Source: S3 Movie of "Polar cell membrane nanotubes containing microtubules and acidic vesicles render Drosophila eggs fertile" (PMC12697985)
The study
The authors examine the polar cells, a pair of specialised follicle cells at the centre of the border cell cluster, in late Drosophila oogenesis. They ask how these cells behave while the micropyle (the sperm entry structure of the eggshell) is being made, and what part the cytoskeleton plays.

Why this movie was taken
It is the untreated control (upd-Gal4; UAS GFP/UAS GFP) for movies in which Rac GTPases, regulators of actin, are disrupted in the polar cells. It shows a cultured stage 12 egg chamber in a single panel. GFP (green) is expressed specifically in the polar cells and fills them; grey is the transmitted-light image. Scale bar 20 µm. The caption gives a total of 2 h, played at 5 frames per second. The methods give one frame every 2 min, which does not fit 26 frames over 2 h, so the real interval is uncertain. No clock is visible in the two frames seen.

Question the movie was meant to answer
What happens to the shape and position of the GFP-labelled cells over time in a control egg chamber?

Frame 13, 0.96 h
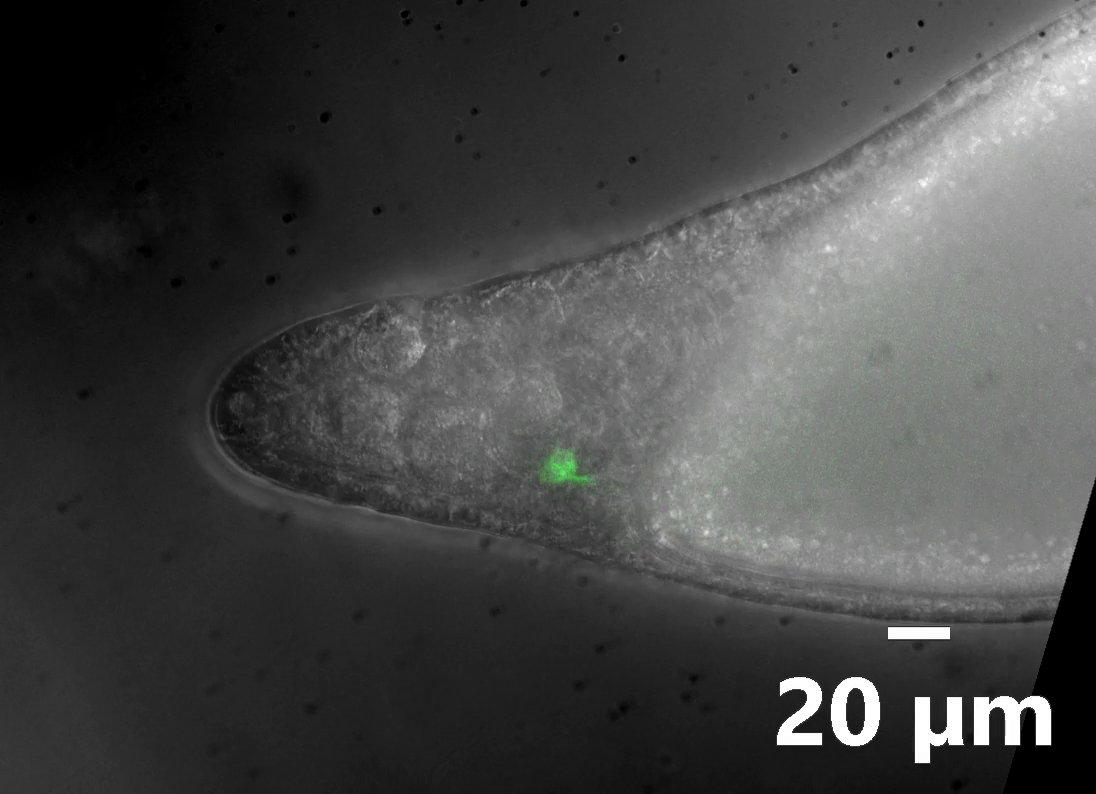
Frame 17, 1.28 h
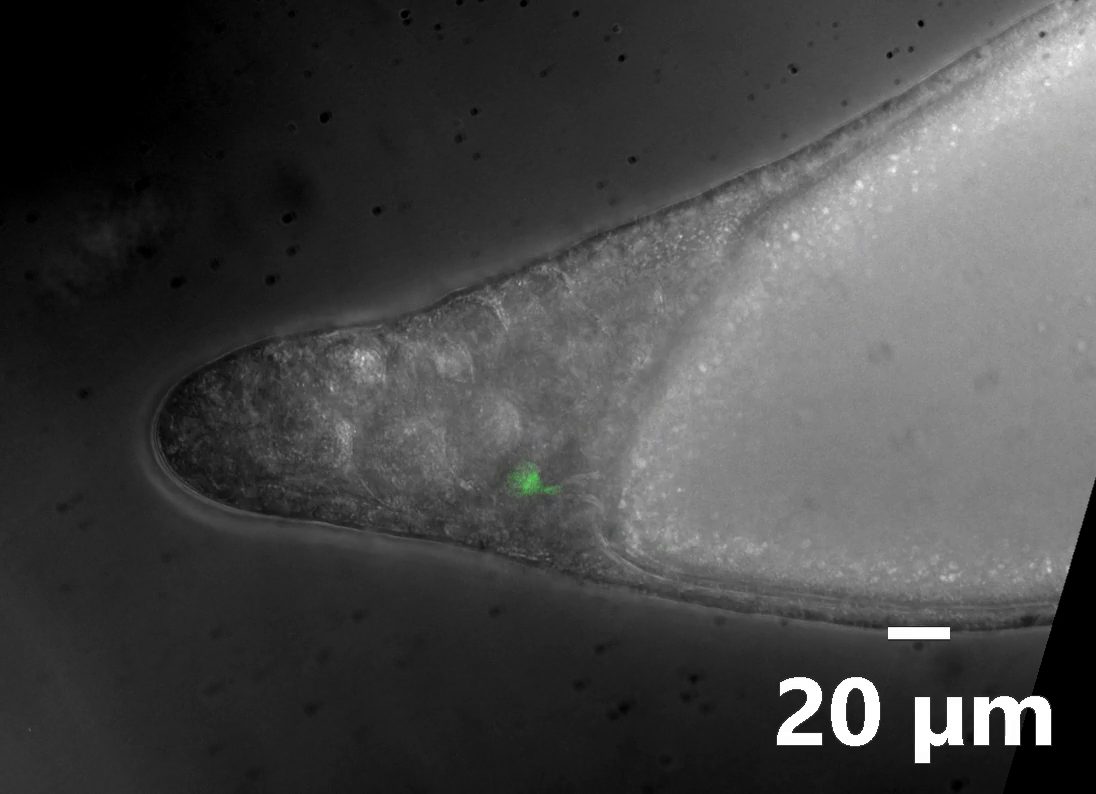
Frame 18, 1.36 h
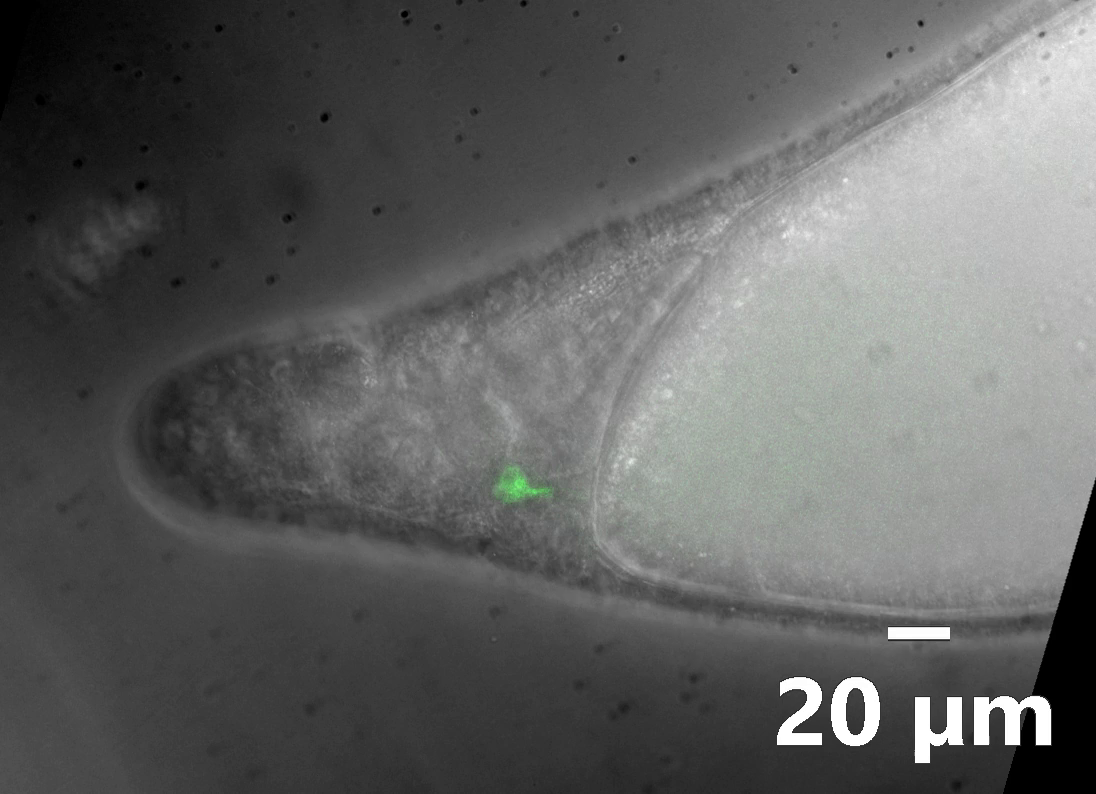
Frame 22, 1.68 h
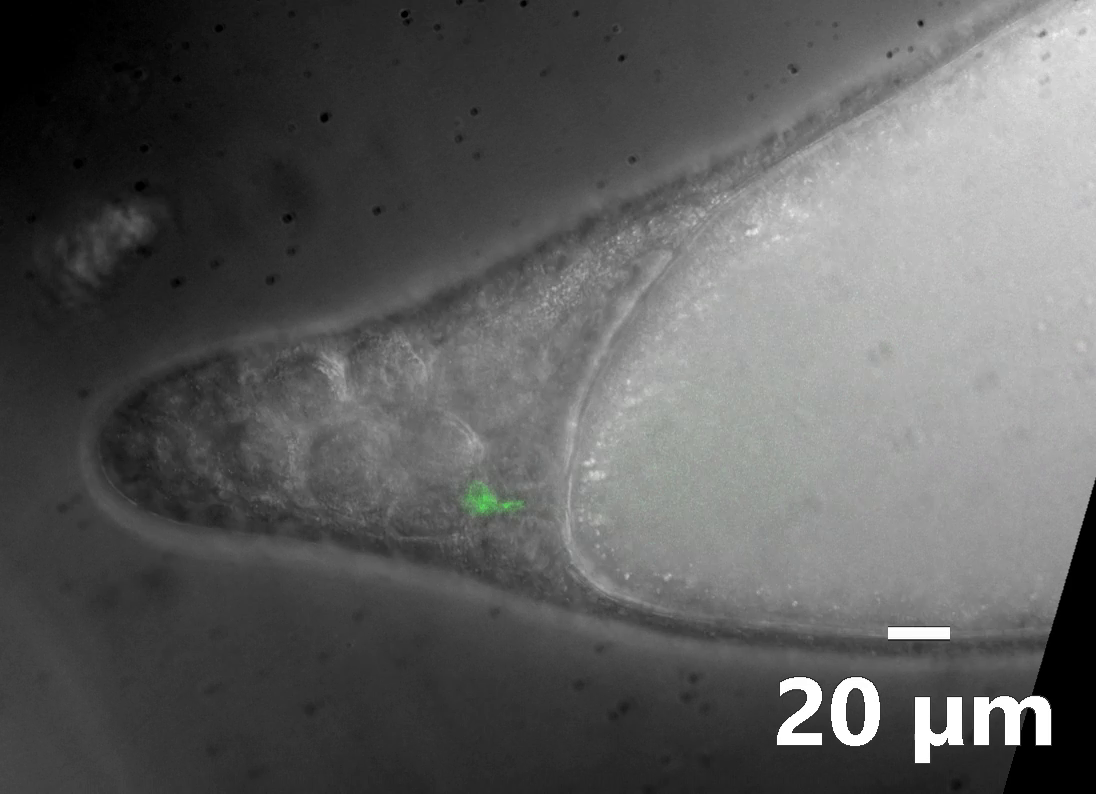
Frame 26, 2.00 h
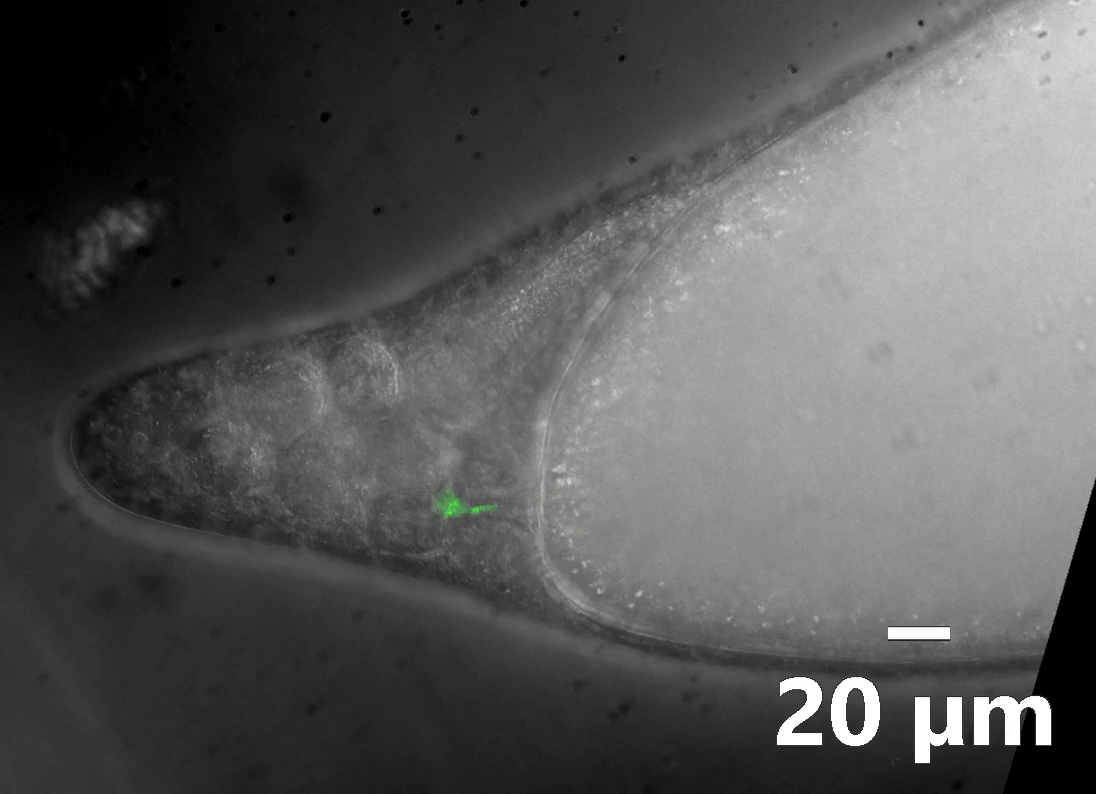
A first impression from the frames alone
The process tip keeps its distance from the eggshell while the body recedes, as if the process is drawn out from a held tip. Seen: once the contour is clear, the tip stays about 13-14 µm from it while the body falls back by 2-4 µm and the process lengthens by a similar amount. Inference: the tip may be tethered, through unlabelled border or centripetal cells or nascent micropyle material, while the nurse cell side carries the body away. An active process growing at just the rate the body recedes would look the same. Passive drawing out would change how a Rac phenotype is read, since Rac could act through adhesion or cell stiffness.

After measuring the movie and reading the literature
Egg pore-forming process lengthens as its cell recedes
In two of two control fly egg chambers that could be measured, the process that helps form the sperm-entry pore got 2-4 µm longer while its tip stayed at a steady distance from the forming eggshell and its cell body moved back, but in a third chamber with disturbed Rac the tip did advance, so passive stretching is possible and not shown.

During late oogenesis the two polar cells send a thin process towards the oocyte, around which the sperm channel of the micropyle forms. The first reader noticed that, late in this control movie, the tip keeps its distance from the eggshell while the cell body falls back, and asked whether the process is drawn out from a held tip.

What could not be tested comes first. No tissue was cut, no neighbouring cells were labelled, and the movies show a single plane. Cause and attachment are therefore untested.

The geometry is real. Over frames 18-26 the gap stays at 14.2-15.2 µm, body centre to contour rises from 26.1 to 29.1 µm, and centre to tip from 11.6 to 13.9 µm; three thresholds agree. Part of this is narrowing of the body, whose rear edge recedes only 1-2 µm. Most of the process formed earlier. Another control, S10, repeats it: the gap is steady near 18 µm over frames 9-21 while body distance and process length each rise about 4 µm. That makes two of two controls at this magnification. The Rac1N17 movie shows it only in its last four frames, the DMSO movie not clearly, and two movies have no visible contour.

I then asked whether the tip advances past nearby tissue, the first reader's own refuting condition. In the main movie it does not: it stays within 0.4 µm of tissue ahead and above, although it lags tissue below by 1.5-2.1 µm. The body follows the upper tissue and slips 5-6.5 µm against the lower, so the motion is shear with one-sided stretch. In S10 the tip also stays within 1.4 µm of its surroundings with the larger window, but the smaller window gives disagreeing sides. In the Rac1N17 movie the condition is met: over frames 20-26 the tip advances 2.0-2.7 µm past tissue on every side, out of 3.8 µm of lengthening. Drawing out is therefore not a general rule.

The paper plots length only (Figs 3K, 4E, S3F, S5C). Its evidence limits the idea further: processes form when the cluster is detached from the micropyle (S6 Fig), and strong microtubule disruption keeps them short. Rac disruption is reported as harmless, so no Rac phenotype needs rereading. In S10 and Rac1N17 a dark line joins the GFP tip to the eggshell; what it is remains unknown.

The nearest known case is retrograde extension of zebrafish olfactory axons (PMC5561127). What is left as new is the same geometry in two fly control movies. Passive lengthening is an open inference at about one in four; growth from the base would look identical. Cutting the tissue on either side, or marking positions along the process, would decide.

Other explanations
1. Active microtubule-based growth, at the tip or from the base. For: microtubule disruption (Fig 4E; text); the tip advances past its neighbours in S4; most length precedes the window. Against: no tip advance in the main movie or in S10 with the larger window. Growth inserted at the base would be invisible here. About 40%.

2. Mixed: active formation first, later separation of tissues with both stretch and insertion of material. Fits all movies. About 25%.

3. Apparent lengthening from body narrowing, focus, or the GFP tip being only the visible end of a longer structure (dark line beyond it in S10 and S4). Against: same slopes at three thresholds; in S10 the rear edge also recedes 4-5 µm by frame 21. About 10%.

4. Drift or registration: rejected, because all distances are between objects in the same frame.

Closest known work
Nearest: PMC5561127 (opened, passages): zebrafish olfactory axons extend as cell bodies are moved passively away from tips attached to the brain. Same geometry; it has ablation, drug and neighbour tests, and concerns neurons. Left as new here: the same geometry seen in two control movies of polar cells at the fly micropyle, without a test of force or attachment.

PMC12697985 (source, opened): same cells; length only.
PMC7900421 (opened, passages): C. elegans amphid dendrites, towing versus retrograde extension; same question of which end moves.
PMC6334976 (opened, passages): zebrafish micropylar cell; microtubules and opposed rotation proposed to drive boring; similar function, different motion.
PMC6400498 (search abstract only): dendrite tips carried by migrating epidermis.

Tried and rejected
- Automatic contour detection in main frames 8-17: jumps between structures; no gap quoted there.
- Neighbour tracking from raw per-frame tip positions: jittery, bootstrap intervals unusable; replaced, with its contrary values reported above.
- Neighbour tracking in main frames 9-17, S2 and S6: sides disagree by many µm; treated as uninformative, not as support.
- S6 gap kymograph: a dark band comes in from about 16 to 12-13 µm, then holds while length is nearly constant; not a test.
- Fixed specks near the process: first only avoided as landmarks, then removed by subtracting the time median; the main result held.

